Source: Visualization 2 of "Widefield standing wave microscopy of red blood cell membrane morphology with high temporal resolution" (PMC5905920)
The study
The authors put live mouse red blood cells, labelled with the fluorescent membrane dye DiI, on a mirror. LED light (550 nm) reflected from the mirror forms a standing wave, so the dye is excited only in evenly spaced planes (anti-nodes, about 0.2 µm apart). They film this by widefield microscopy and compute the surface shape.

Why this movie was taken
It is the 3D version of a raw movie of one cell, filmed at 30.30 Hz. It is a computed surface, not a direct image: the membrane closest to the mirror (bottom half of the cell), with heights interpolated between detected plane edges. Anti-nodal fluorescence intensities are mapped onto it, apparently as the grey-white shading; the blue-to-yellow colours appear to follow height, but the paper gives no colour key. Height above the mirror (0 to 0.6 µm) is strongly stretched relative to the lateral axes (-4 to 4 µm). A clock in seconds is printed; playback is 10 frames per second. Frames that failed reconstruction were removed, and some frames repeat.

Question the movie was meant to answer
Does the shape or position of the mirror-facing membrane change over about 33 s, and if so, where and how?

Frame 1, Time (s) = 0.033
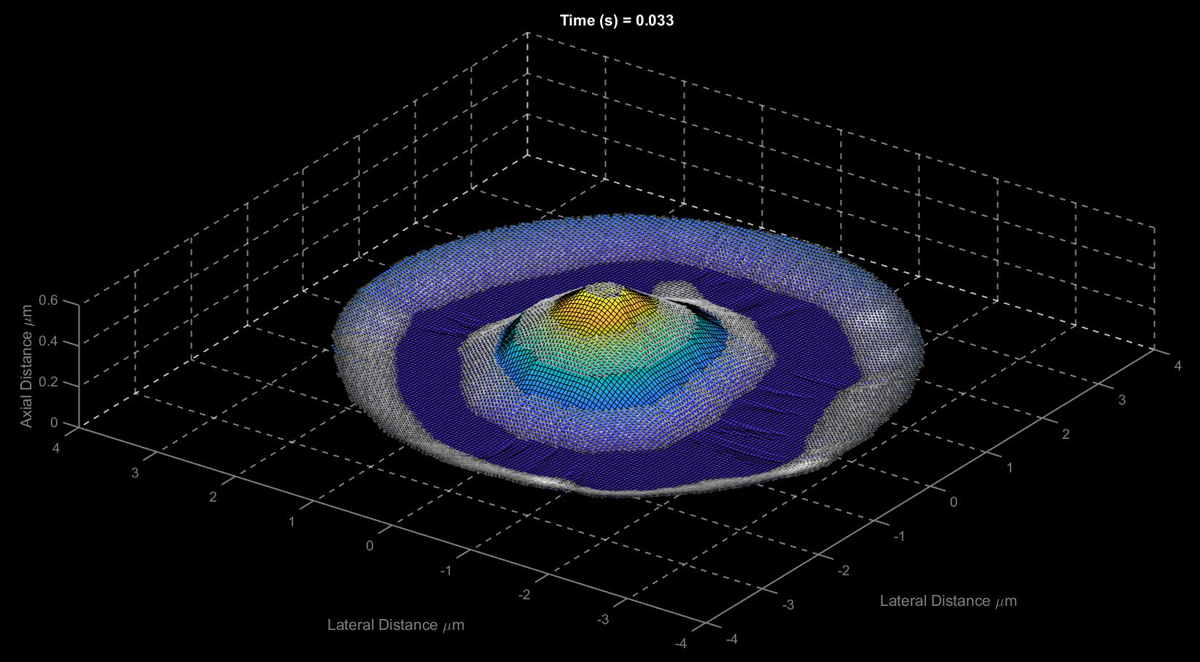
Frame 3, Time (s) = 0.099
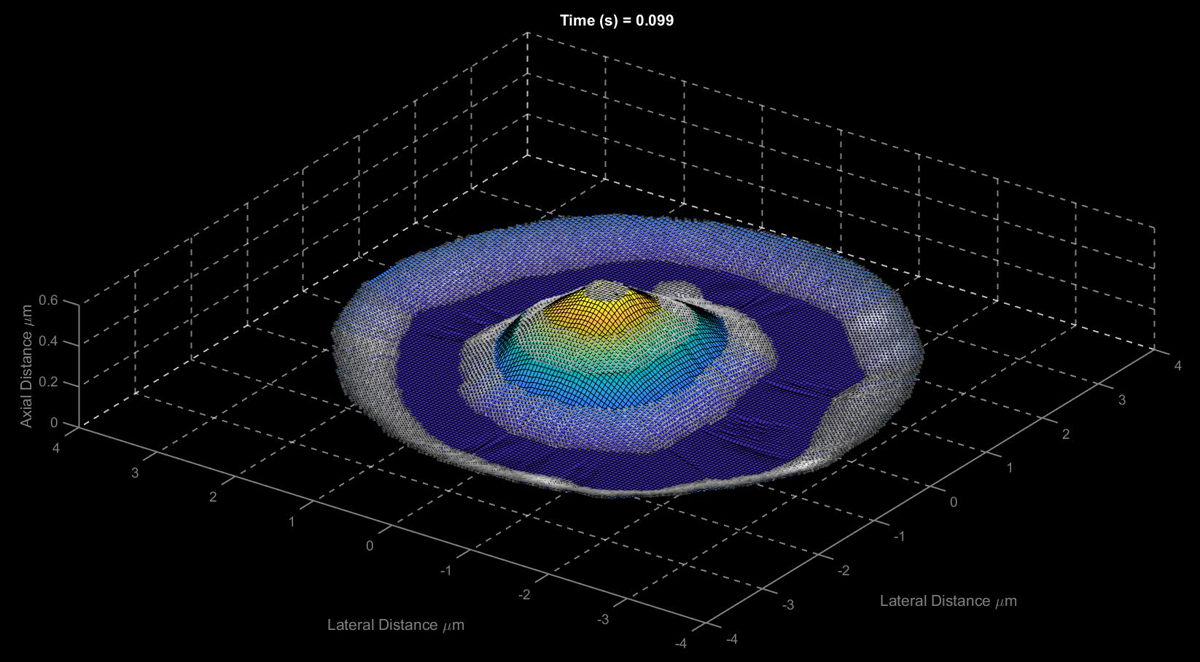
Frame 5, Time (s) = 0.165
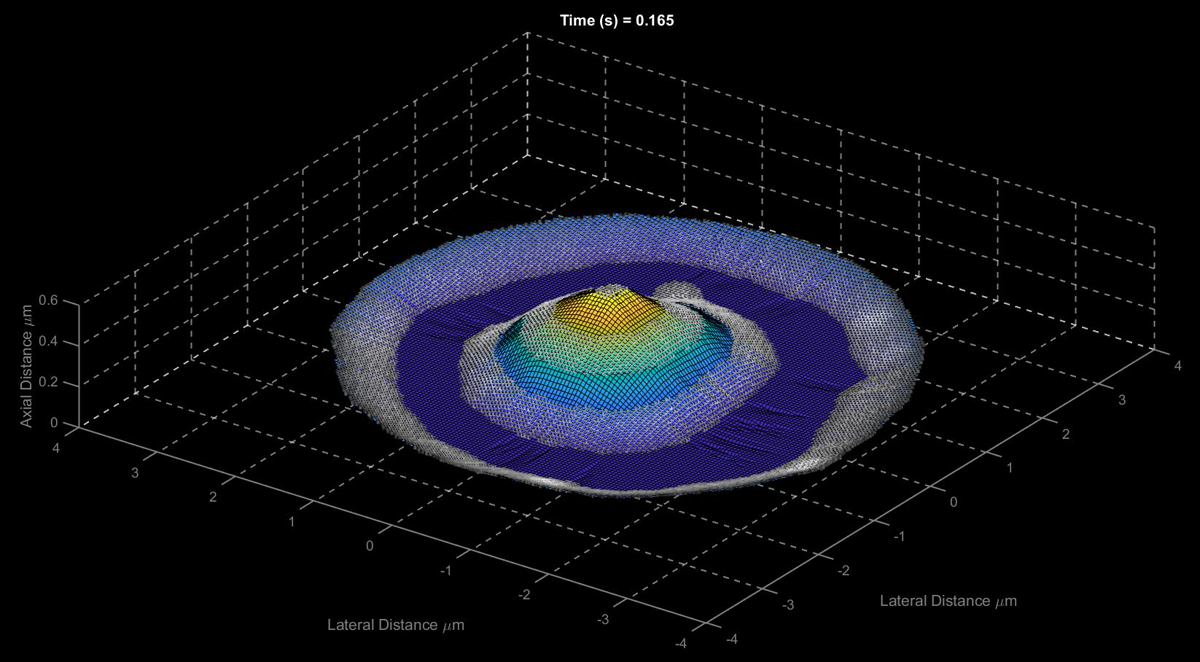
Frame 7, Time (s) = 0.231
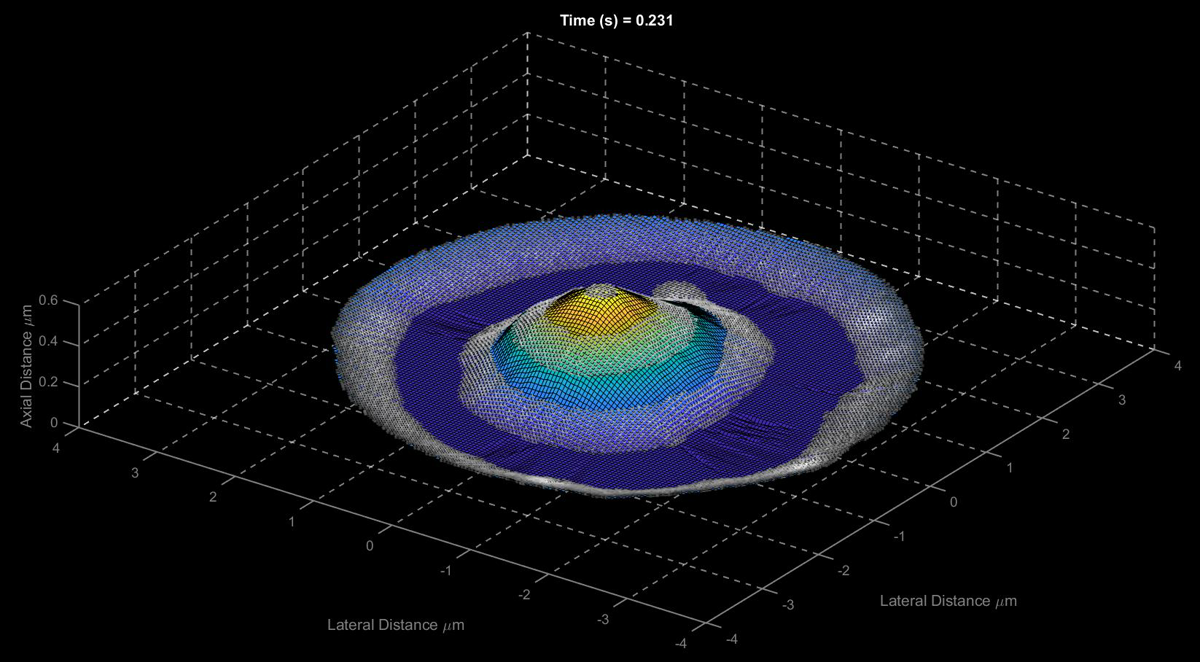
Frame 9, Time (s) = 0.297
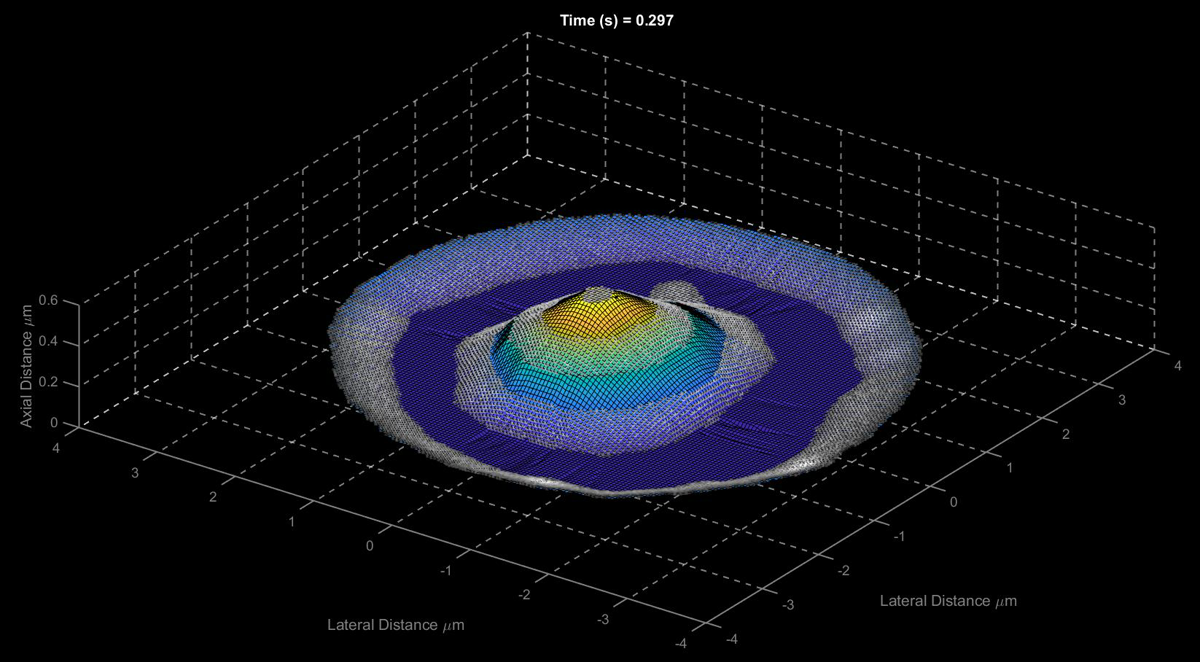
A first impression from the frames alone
A spur from the dimple's foot keeps its DiI-bright tip in one place for 33 s. Seen: the patch sits at the same place beside the dimple in every sampled frame, including the flat-topped ones (175, 701, 785). The notes trace it in the raw movie to a spur continuous with the dimple's foot, with constant reach. Known: DiI moves freely in a fluid bilayer, so a dye-rich spot should disperse, and a passing undulation would not stay put. Inference: the spur is probably a fixed low membrane ridge crossing the first anti-node. It may be held by a local skeletal irregularity, a contact point on the mirror or material beneath the cell. A smooth discocyte underside would not be expected to carry such a local feature. Alternatives are a trapped dye aggregate or a particle under the membrane.

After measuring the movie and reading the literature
Red cell "ridge" is more likely a dye speck
In the one red blood cell filmed, a small spur beside the dimple stays in place for 33 seconds, but it is more likely a stationary bright speck of membrane dye fused with the nearest height contour by the reconstruction than a ridge of membrane, although a ridge is not excluded.

The tests that would decide the matter, a second wavelength, photobleaching recovery and other cells, cannot be made with these files. Everything below concerns one spur in one cell.

The cell rests on a mirror, and each bright ring marks where its lower membrane crosses an excitation plane. Beside the dimple, one ring carries a short spur. It is present in 491 of 491 kept frames of the 3D movie and in the raw movie of the same cell. Its edge stays 2.22 um from the dimple centre with 13 nm scatter, no steadier than the rest of the ring, 15 nm. The observation stands.

The fixed-ridge reading is not supported, though not excluded. After deconvolution the tip becomes a round blob, twice as prominent (0.12) as in nine simulated uniform ridges (0.05-0.07). Its contrast is 1.2-1.3 times the ring's. Its local contrast fades faster, 11.3 +- 0.7 per thousand per second, than any of 47 ordinary maxima in the cell, and simulated edge retreat does not reproduce this. In a simplified copy of the published segmentation, subtracting one spot shortens the spur from 2.31 to 2.05 um, and adding one at five of five other bearings creates a 0.30-0.42 um extension. A spot is therefore sufficient to draw such a spur; its drawn height would then come from touching the ring.

Several results count against this reading. Absolute fading at the tip, 9.49 against 8.50 for the ring, is partly explained by about 20 nm of edge retreat. Only five of nine bright maxima, tip included, fade faster than the ring's 99th percentile; three do not. Without deconvolution, the second maximum averaged over the whole movie is not significant (0.46 counts, 0 to 0.89). A blunt ring corner remains after subtraction.

Immobility does not favour a ridge: other bright spots in this cell are equally still, and Figs 8 and 9 show spots lasting minutes, in Fig. 9 without a standing wave.

The paper shows the spur in Figs 3 to 6 without comment. It states that bright spots between planes are believed to be free dye clumps that cannot be given heights. DiI is known to aggregate at the salt level of PBS.

I put a stationary dye-rich spot at about 65%, a ridge at 20% and a bud, vesicle or particle at 13%. What is seen is a compact, steady, locally fast-fading bright feature; its nature and what holds it are untested. The main value is a caution about reading relief from this reconstruction.

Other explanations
A. Fixed low membrane ridge crossing the first anti-node (first reader): about 0.2. For: steady, continuous with a real blunt ring corner at the same bearing, raw second maximum weak, absolute fading partly explained by edge retreat. Against: excess contrast, stronger deconvolved tip than simulated uniform ridges, fast local fading. Only uniform ridges were simulated; one whose tip sits exactly at the anti-node could be brighter.
B. Small bud, vesicle, fold or particle holding extra membrane: about 0.13. Would also look like a compact blob; nothing here separates it from a dye clump.
C. Error confined to the 3D rendering: excluded for the bright feature (it is in the raw movie); not for its drawn height.
D. Fixed camera or optics defect: about 0.02, not strictly testable because the cell hardly moves.
Immobility decides nothing: bright spots elsewhere in this cell are equally still, and spots persist in Figs 8 and 9.

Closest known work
Nearest: PMC5905920 (source, opened) shows the same feature in figures and proposes dye clumps for bright spots between planes; it does not discuss the spur. Left as new: only the measurement that this spur is compatible with such a spot, a caution about the reconstruction.
PMC10100391 (passages opened): about 150 mM NaCl, as in PBS, makes DiI aggregate; vesicles, not red cells.
PMC4258645 (passages opened): standing-wave contour maps of mouse red cells, with long membrane protrusions in Fig. 4a, d, so real protrusions occur; not time-resolved.
PMC7858599 (passages opened): several excitation wavelengths, dye spots in live cells; other cell types; supplies the deciding test.
PMC5487352 (passages opened): stable submicrometre lipid domains in red cells on poly-L-lysine; different probes.

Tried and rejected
Tip-to-ring intensity ratio: nearly constant (1.087 to 1.065), which by itself fits a freely exchanging membrane. Comparison with four hand-picked rim spots (9.06-9.74) was too favourable; replaced by all nine maxima above a fixed threshold, three of which do not fade fast. Absolute fading demoted after simulated edge retreat reproduced part of it. Raw second maximum demoted: interval includes zero. First ridge simulation (finger added on top of the ring) made the root too bright and was uninformative; the union model was used instead. Position steadiness: no difference from ring. Gaussian fits to spotR and the ring bump failed. Faint spot at (145,109): too weak. First script failed on a module.

